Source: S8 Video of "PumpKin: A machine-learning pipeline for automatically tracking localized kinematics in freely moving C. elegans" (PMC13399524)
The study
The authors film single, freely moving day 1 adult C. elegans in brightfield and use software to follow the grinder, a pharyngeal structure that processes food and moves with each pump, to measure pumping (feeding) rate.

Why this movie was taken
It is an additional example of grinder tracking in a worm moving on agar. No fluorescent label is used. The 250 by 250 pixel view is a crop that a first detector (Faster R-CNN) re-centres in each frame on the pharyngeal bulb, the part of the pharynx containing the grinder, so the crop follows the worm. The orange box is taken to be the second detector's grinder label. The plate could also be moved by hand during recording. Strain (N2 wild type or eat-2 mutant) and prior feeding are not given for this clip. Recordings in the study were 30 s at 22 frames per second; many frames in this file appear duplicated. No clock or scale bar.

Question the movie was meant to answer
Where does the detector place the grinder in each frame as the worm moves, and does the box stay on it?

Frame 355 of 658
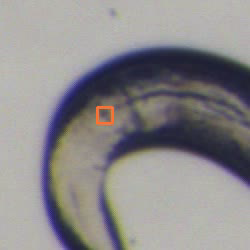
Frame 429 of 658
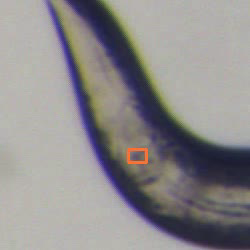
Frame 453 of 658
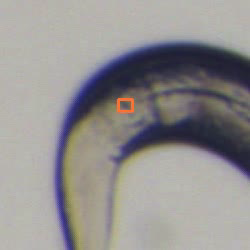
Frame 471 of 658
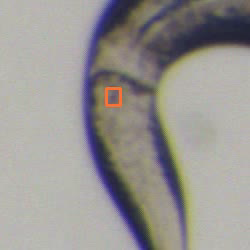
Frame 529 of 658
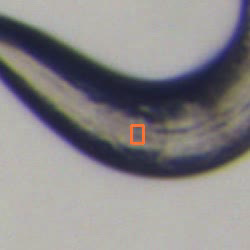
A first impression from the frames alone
Candidate grinder strokes cluster at one phase and one side of the body bend. Seen: the only three episodes in which the labelled spot shifts toward the pharynx-intestine boundary and back all occur as a bend to the same side leaves the bulb and the neck straightens (compare frames 375, 469-471 and 582). Equivalent phases of opposite-side bends gave no clear stroke. Established: pumping has its own pacemaker and excitatory motor neurons, so strict locking to body bending is not expected. Inference: pumping may be gated or eased by head and neck posture, the strokes may only be visible in this posture, or bending may move the bulb's contents passively. Any of these would bias pump counts from moving worms by bend phase. The sample is three episodes, and the rate is close to the sampling limit.

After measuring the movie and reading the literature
Worm feeding strokes clustered late in one-sided bends
In one crawling worm, all four clear episodes of backward jerks of the food-grinding structure came late in bends to one side, but two other such bends had none, about two fifths of bent frames could not be scored, and no second worm could be tested.

The test that would settle this could not be made: no second worm was scorable. The claim therefore covers one worm.

The worm crawls on agar, where this laboratory counts about half a pump per second off food. A pump in brightfield is a fast backward retraction of the grinder toward the rear of the terminal bulb (PMC7347390). The first reader saw three such episodes, all at the same moment of a bend to one side.

I straightened each available frame along the body and measured the box-to-boundary distance. The episodes are there. Distance falls from 25-27 px to 17-22 px at 361-377, 465-473 and 573-581, against a scatter of 1.5 px. A fourth, missed by the reader, is at 273-275. In registered close-ups the worm's outline hardly changes while the bulb interior rearranges between successive sampled frames; the full-field movie of the same recording agrees. I infer repeated pharyngeal strokes, not slow squeezing by the bend. Contraction itself was not measured, and in 365, 369 and 373 the box may have jumped.

All 4 of 4 clear episodes fall at phase 0.75-0.95 on one side. But they fill only 4 of 6 passages through that phase: frames 9-25 and about 125-135 have none. Clustering against measurable frames gives p=0.025, chosen after viewing; with the episodes' own spacing kept, 25% of shifts do as well. The bouts are about one bend period apart, which an independent bout rhythm could also give.

More speaks against neat locking. Two strict dips, 195 and 227, are off pattern; neighbouring boxes are oversized, so I doubt them. Ten dips with an unclear boundary, one of them borderline on the opposite side (37), lie mostly at other phases and were excluded by rule. About 40% of frames on each side are unclear, and several opposite-side runs lock onto a false line. Still, 88 clear opposite-side frames hold only one doubtful dip. Only alternate frames were available, so short strokes may be lost.

S7 is the same recording; S6 is too low in contrast (20 of 337 frames); on-food S4 was not measured. In the parts of the paper I examined (Figs 2, 4, 5, keyword passages and the first response letter) pumping is plotted over time, never against posture. Figs 1 and 3 and the second letter were not opened. The nearest paper opened reports egg laying locked to bend phase; what is left as new is only a possible pumping case.

I commit to sparse pump bouts with chance alignment (about 70%), and leave bend gating at about 10%, or 8% for the specific one-sided version. Grinder distance against curvature in the authors' off-food recordings would decide it.

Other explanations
1. Real gating or easing of pumping by bend phase or side (about 10%). For: 4 of 4 clear episodes on one side. Against: two empty passages, p=0.25 with spacing kept, no second worm. 

2. Passive displacement of bulb contents by bending (about 8%). For: always late in a strong bend. Against: distance alternates within 2-4 frames in 361-377 while the outline changes smoothly, and two equivalent passages lack it. Untested without a muscle marker. 

3. Visibility or tracker bias as the sole cause (about 12%). For: about 40% of frames on each side fail the clarity rule; coverage is lowest at phase 0.6-0.7 (6 of 26); runs near 39-43, 153-159, 307-313, 399-405, 521-531 and 595-605, all on the opposite side, lock onto a false line beside the box; 365, 369 and 373 may be box jumps; ten low-clarity dips at other phases or sides were excluded by rule. Against: the boundary and bulb interior themselves change in registered images, and the 88 clear opposite-side frames hold one doubtful dip (195). 

Only alternate frames were available, so brief strokes can be missed anywhere.

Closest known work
PMC7347390 (Cermak 2020, passages opened) is nearest. Same: grinder-to-bulb-end distance used to detect pumps in freely moving worms, and a motor program locked to the forward bend phase. Differs: the locked program is egg laying with PDE calcium; no pumping-phase result in the passages returned, but I did not read it all. Left as new: only the possible locking of pumping to bend phase, in one worm. 

PMC9462848 (PharaGlow, passages opened): pumping and velocity measured together off food, pumping irregular off food; no bend phase in the passages seen. 

PMC5760098 (passages opened): silencing body-wall muscle inhibits pumping, with proprioception as speculation; differs in being artificial tonic relaxation. 

PMC5296638 (feeding bursts): search summary only, not opened.

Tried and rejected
First midline orientation flipped between frames; fixed by temporal continuity. The first boundary finder gave outliers (7, 93, 365, 373); the stricter one still locked onto false lines at 8-11 px, excluded by the d>14 px and score>1.2 rule. That rule also drops frames 365, 369 and 373 of the first episode and the ten low-clarity dips listed above. Detector misses at 19, 113, 161 and 583: at 19 and 161 the grinder is visible in the image and the miss is not a stroke; 583 shows a disrupted bulb. The pipeline failed the clarity rule on S6. On-food S4 was not measured; visually obvious episodes in S8 were the only check that the measurement finds a visible case.

